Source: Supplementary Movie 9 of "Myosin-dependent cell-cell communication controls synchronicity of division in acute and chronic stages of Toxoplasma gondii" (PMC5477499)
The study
The authors work on Toxoplasma gondii, a single-celled parasite that multiplies inside a vacuole in its host cell. They study its myosin motors and use fluorescence recovery after photobleaching (FRAP) to ask how parasites sharing a vacuole relate to one another.

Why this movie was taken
It tests the role of actin. Tachyzoites (the fast-growing stage) of the type I ΔKU80 strain, the control strain, labelled "KU80-KO", were treated for 8-10 h with 1 µM cytochalasin D ("CytD"), which disrupts actin filaments. Green is GFP, which in these experiments is generally soluble in the parasite cytosol. Three separate recordings, each of one vacuole, are side by side; the right panel is black by the last frame. In the first frame, red ovals outline the bleached areas and numbered squares mark areas where intensity was measured. FRAP sequences in this study have three images, two full-power 488 nm bleaches, then an image every 5 or 10 s. The clock reads 03:00 (apparently min:s) in the last frame. Scale not given.

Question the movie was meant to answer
After long cytochalasin D treatment, how does GFP fluorescence change over time in the bleached parasite and in the others in its vacuole?

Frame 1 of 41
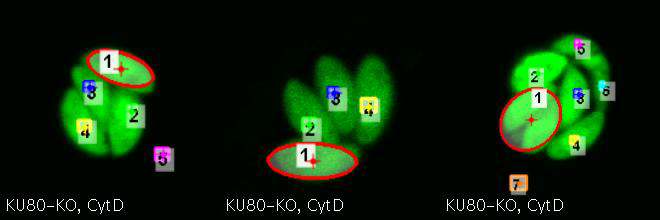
Each cluster is a family of tachyzoites descended from one invader and enclosed in a single parasitophorous vacuole. Tachyzoites divide by endodyogeny, building two daughters inside the mother, and from other work sisters in normal vacuoles stay joined at their basal ends around a residual body, often as a rosette. Those joints can carry cytosol, so soluble GFP, a small inert protein, can diffuse from one parasite to another. Bleaching one parasite tests this: if the joint is open, it should regain fluorescence while connected siblings lose some; if sealed, it should stay dark, because new GFP synthesis and maturation are too slow to matter within about three minutes. Cytochalasin D for 8-10 h, roughly one division cycle, asks whether making or maintaining these joints needs actin filaments.

Here GFP still fills every parasite, including those in the outlined areas, so this looks like the pre-bleach state. The left and middle vacuoles show about four parasites each, the right at least six. The middle target lies across the ends of its splayed siblings, and the others pack irregularly rather than in clear rosettes, possibly a drug effect, though orientation matters too. The right-hand target spans two lobes separated by a dark cleft, so it may include two parasites. Touching neighbours do not prove continuity; recovery will.

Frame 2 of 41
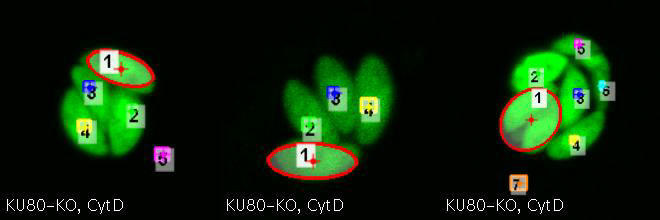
The parasites did not visibly change: all three vacuoles still hold their GFP, including the parasites marked for bleaching, and none of them shifts position. This is still the pre-bleach baseline. Most parasites dim by only about 2-3% from the previous exposure, so ordinary imaging costs little GFP and a later sharp loss can be put down to the bleach.

The steady state carries one hint. Siblings with freely mixing cytosol should settle at similar GFP concentrations, yet in the right vacuole the parasite next to the target (2) looks brighter than most of its siblings. That could mean some siblings are no longer exchanging cytosol after cytochalasin D, but parasites lying at different depths in one optical section would give the same unevenness. The more even siblings in the left and middle vacuoles do not prove sharing either, since they inherited GFP from the same mother.

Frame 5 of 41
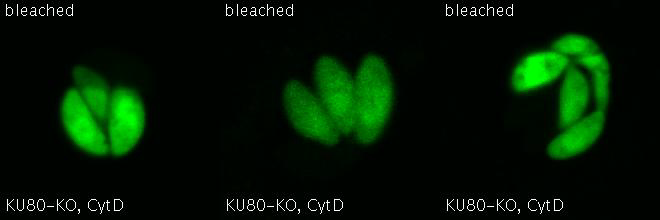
The bleach has destroyed about 95% of the GFP fluorescence throughout the targeted parasites, including ends that lay outside the ovals, as expected if soluble GFP moves freely within each cell and passes through the beam. No recovery is visible yet. The right target proves to have been two parasites, both now dark, so that vacuole held at least seven.

Unbleached siblings lost signal in the same step, most of all those bordering the oval. Parasite 3 drops by about 40% on the left and 30% on the right, parasite 2 in the middle by about 25%, and parasites 4 and 2 on the right by roughly 20% and 15%. Siblings farther from the beam lose a tenth or less, and left parasite 2 loses nothing. They may have traded GFP with the target through an open joint during the bleach, but the losses follow closeness to the oval, and left parasite 3 is darkest at the tip that touches it, so stray light is at least as likely. Some of this dimming may also be reversible GFP photoswitching rather than destruction.

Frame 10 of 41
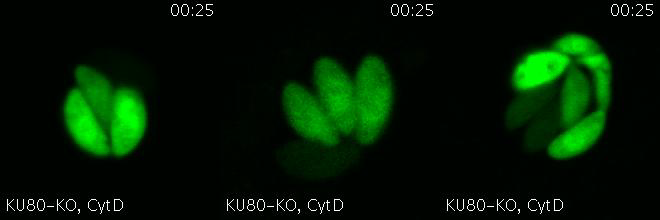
GFP is now seeping into bleached parasites in two of the three vacuoles, so at least some siblings still share cytosol after cytochalasin D. On the right, both bleached parasites emerge from black within 5-10 s and keep brightening slowly, while parasite 3 beside them dims, as expected of a donor. The middle target also regains a faint, even glow, though its siblings show no clear loss. The left target barely changes and may be sealed off or only very weakly connected.

The left parasite 3 gives an internal comparison: its dark tip evens out with the rest of the cell within about 10 s. GFP therefore mixes quickly inside one parasite but passes slowly between parasites, probably because a narrow neck limits it. That favours stray bleaching for its earlier dimming.

Reversible GFP photoswitching could add to the early recovery, but would not explain a donor's loss. The brightest sibling on the right holds steady, although near-saturated signal could hide a small loss.

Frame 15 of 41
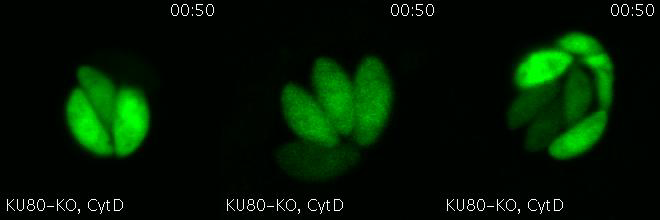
Cytosolic GFP keeps flowing down its concentration gradient, most clearly in the right vacuole. There, parasite 3 loses about 30% of its signal in 25 s along its whole length while the two bleached parasites brighten, so the three are converging. Parasites 2 and 4 and the curved sibling next to 2 dip together by only about 4-6%, which looks like a small focus change rather than donation, and imaging alone cannot explain parasite 3's loss. This vacuole therefore seems split into a group that exchanges GFP readily and sisters that are isolated or more weakly joined.

The middle target also keeps filling evenly, from about 18% to 28% of its starting level, too slow a gain for fast GFP photoswitching. A donor is emerging: parasite 4, the sister farthest from the bleached cell along the fan, falls by about 9%, while 3 fades only slightly and 2, lying against the target, does not. Its basal end points toward one end of the target, so the joint probably lies there, and contact between cell sides does not predict who shares.

The left target stays almost dark beside bright sisters, which strengthens the case for a closed or very restricted joint. Cytochalasin D has not abolished exchange, but it varies between siblings; this movie has no untreated vacuole, so that variation cannot be pinned on the drug.

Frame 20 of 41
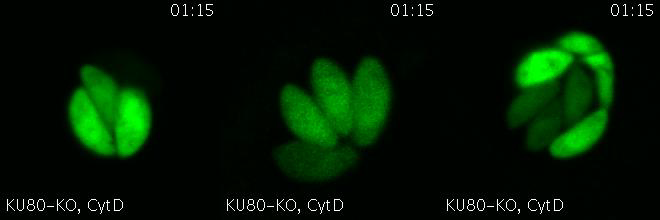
GFP continues to equalise between connected parasites. In the middle vacuole the bleached parasite keeps brightening, to about 36% of its starting level, while parasite 4 fades a further 7%, parasite 3 by about 3%, and parasite 2 not at all. The vacuole's summed signal holds steady, so imaging loss is small and GFP is being moved rather than destroyed. Parasite 4 is thus the main donor, with parasite 3 probably adding a little.

On the right, parasite 3 and the two bleached parasites are now close in brightness and changing more slowly, as expected when the gradient driving diffusion runs down. The trio remains far dimmer than the steady sisters around it, so little GFP appears to enter from outside, which supports a separate exchange group.

On the left, the target stays nearly dark, but its sisters are not all isolated. Parasite 3, dimmed at the bleach, has been refilling since about 00:25, gaining roughly 9%, while parasite 4 beside it loses about 5% and parasite 2 holds steady. That opposite change points to a slow joint between 3 and 4 that leaves out the target and probably parasite 2. Exchange after cytochalasin D thus differs from one pair of siblings to another, even inside one vacuole.

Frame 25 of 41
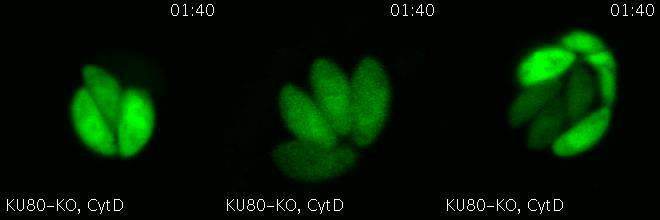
The connected groups are now at different stages of mixing. On the right, parasite 3 and the two bleached parasites hardly change and stay at similar low levels, so net GFP flow among them has nearly stopped. Their summed signal has fallen by less than a tenth since 00:10, so what parasite 3 lost the other two gained. One donor diluted into two emptied cells explains why all stay dim, while the still-bright sisters around them show little sign of contributing.

In the middle vacuole, the target still brightens slowly and evenly, to about 40% of its starting level, as parasite 4 fades further. Parasite 3 declines less and parasite 2 barely changes, so parasite 4, at first as bright as any sister, is now the dimmest of the three. A longer or narrower junction than in the right trio probably slows exchange here.

On the left, the target remains almost dark, but parasites 3 and 4 keep converging: the difference between them has shrunk by about a third since 00:25, while parasite 2 has faded by less than 2%. The joint to the target is closed or extremely restrictive, whereas 3 and 4 probably still share cytosol slowly. Whether the drug caused either state cannot be told here.

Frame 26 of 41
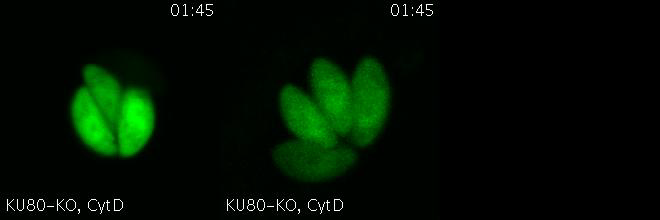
The right-hand recording ends here: its label and clock vanish along with the GFP, so no parasite there lysed, died or lost its cytosol. The last evidence from that vacuole is its state at 01:40, with parasite 3 and the two bleached parasites close together at a low level, well below the bright sisters around them. That supports a nearly mixed trio that exchanges little with the rest, but whether the outer sisters would have contributed later cannot be tested.

The other two vacuoles do not visibly change over this 5 s step. The middle target stays evenly filled but dimmer than its three siblings, so a gradient remains and any flow is too slow to see between neighbouring frames. The left target remains nearly dark after about 100 s beside GFP-rich sisters, which makes a closed or extremely restrictive joint to it more likely. That applies only to the target, since parasites 3 and 4 beside it have been drawing closer in brightness.

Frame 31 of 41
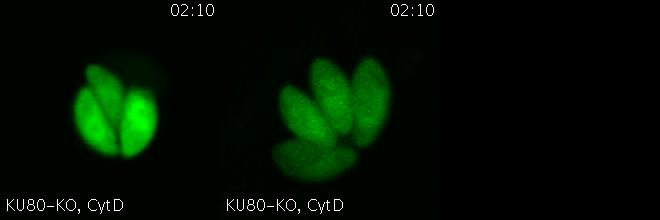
In the middle vacuole, GFP is still passing slowly between siblings about two minutes after the bleach. The bleached parasite gains another 8% or so in 25 s, while parasites 4 and 3 each fade by about 3-4% and parasite 2 hardly at all, so the gap keeps narrowing. The target fills throughout, with no bright end marking an entry point, as expected if GFP spreads through the cell faster than it crosses the junction. The vacuole's total signal is nearly unchanged, so imaging loss is minor and continued transfer is the better explanation.

In the left vacuole, the target stays nearly dark, having regained only about 3% of its starting signal since the bleach, which could be a tiny leak or light from its neighbours. Parasites 3 and 4 continue to converge, 4 losing about 3% here as 3 gains about 1%, while parasite 2 does not fade, so the change is not general loss of GFP signal. The cluster drifts slightly as a unit, probably passively, without its parasites separating. Close packing and shared confinement are clearly not enough for cytosolic exchange; an open joint is needed.

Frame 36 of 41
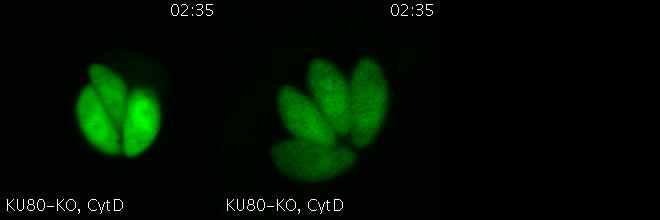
Exchange in the middle vacuole is slowing but has not stopped. The bleached parasite gains about 5% more over these 25 s, to nearly half its starting level, while its sisters fade by about 2% or less. A smaller concentration difference drives less net diffusion, so slowing is expected. The target is still dimmer than all three sisters, least so compared with parasite 4, its main donor. Part of the remaining difference may reflect cell thickness and depth in the optical section, but the continuing gain shows that the two have not yet equalised.

In the left vacuole, the target remains a barely visible shadow, which further supports a closed or extremely restrictive joint to it. Its three sisters all dim slightly together near the end of this interval, which looks like a small focus shift, since it also affects parasite 2, steady until now. Against that shared dip, parasite 3 still gains on both sisters, so slow exchange with parasite 4 probably continues. The whole cluster drifts slightly without its parasites rearranging, so the drift probably reflects host-cell or stage movement rather than parasite motility.

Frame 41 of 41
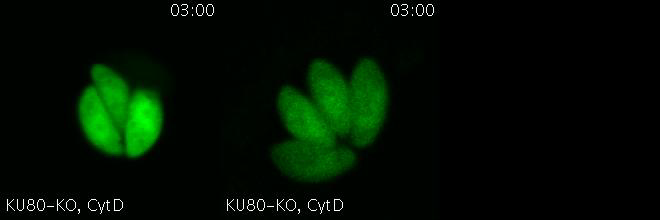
The recordings end with exchange slow but still measurable. In the middle vacuole, the bleached parasite gains about 3% more and ends near half its starting brightness, at roughly three-quarters the level of parasite 4. Parasite 4 began about as bright as any sister and is now the dimmest of the three, having lost about a quarter of its signal since 00:25. The flow is fading as that gradient shrinks, though part of the remaining difference may be optical.

In the left vacuole, the target is still a faint shadow three minutes after the bleach; its trace of signal could be unbleached residue, a tiny leak or light from neighbours. Parasites 3 and 4 have moved much closer: the difference between them is now well under half what it was just after the bleach, so this vacuole too still holds a probable open joint, but not one that serves the target.

Overall, targets in two of three cytochalasin D-treated vacuoles regained GFP, and in one essentially did not. Junctions can thus still pass cytosol after long treatment, but only between some siblings. Some may predate the drug, and its effect on actin is not shown here. Whether actin loss caused the closed or weak joints needs untreated vacuoles and larger numbers.

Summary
Sister tachyzoites in a vacuole can stay joined after division, and soluble GFP diffuses through any open joint. Bleaching therefore tests which sisters share cytosol. At about 00:00 the bleach emptied one parasite of GFP in the left and middle vacuoles and two in the right, and partly dimmed sisters bordering the beam.

In the right vacuole, GFP soon entered both bleached parasites while sister 3 dimmed. By 01:15 the three were at similar low levels, while the outer sisters stayed bright; that recording ended after 01:40. In the middle vacuole, the target filled slowly and evenly to 03:00, ever more slowly, reaching about half its starting level. Sister 4 lost about a quarter of its signal from 00:25 on, sister 3 less and sister 2 little. The left target remained almost dark through 03:00, yet its sisters 3 and 4 slowly converged.

GFP thus spreads quickly within a parasite but slowly between parasites, probably because a narrow neck limits it. Long cytochalasin D treatment did not abolish exchange, but joints differed between siblings.

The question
GFP returned partially to the bleached parasites in two of three vacuoles and essentially not in the third. In the right vacuole, parasite 3 lost GFP as the targets gained it (frames 10 to 20). In the middle vacuole, parasite 4 was the main donor, while the summed signal stayed nearly constant (frames 10 to 41), so GFP was redistributed rather than lost. In the left vacuole, the target regained only about 3% of its starting signal (frames 5 to 41).

The movie answers clearly how fluorescence changed in these vacuoles. It only partly answers what actin does: it has no untreated comparison, only three vacuoles and no view of actin, and some joints may predate treatment. In an untreated vacuole of the same strain (Supplementary Movie 1), the target and its three sisters all converged within about two minutes, and a wholly bleached vacuole stayed dark. In other work, parasites lacking actin showed no recovery in 90 s [PMC5375643], so the recovery seen here may use joints made before the drug or residual filaments.

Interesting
First, each recovering target drew mainly on one sister rather than all. Parasites lacking the actin regulator CAP behave similarly: recovery comes mostly from one neighbour, and sometimes not at all [PMC6785269]. The drug may therefore leave small sharing groups where a whole family would normally share. I am fairly confident of the split, not its cause. Bleaching each sister in turn, after tracking divisions with and without drug, would test this.

Second, on the left, parasite 3, dimmed at the bleach, gained about 20% while parasite 4 lost about 16% (frames 7 to 41). Their combined signal stayed flat to about 01:45 and parasite 2 held until a late dip shared by all three sisters. Slow exchange between 3 and 4 is likely, so a sealed target can sit beside connected sisters. Confidence is fairly high; bleaching 4 would test it.

Third, the targets on the right filled with a time constant of roughly 25-35 s, close to the untreated vacuole, against about 70 s in the middle, so joints may differ in width or length. Confidence is moderate; cell volumes and layout differ. Electron tomography of the same vacuoles, or FRAP with different-sized proteins, could estimate neck size.

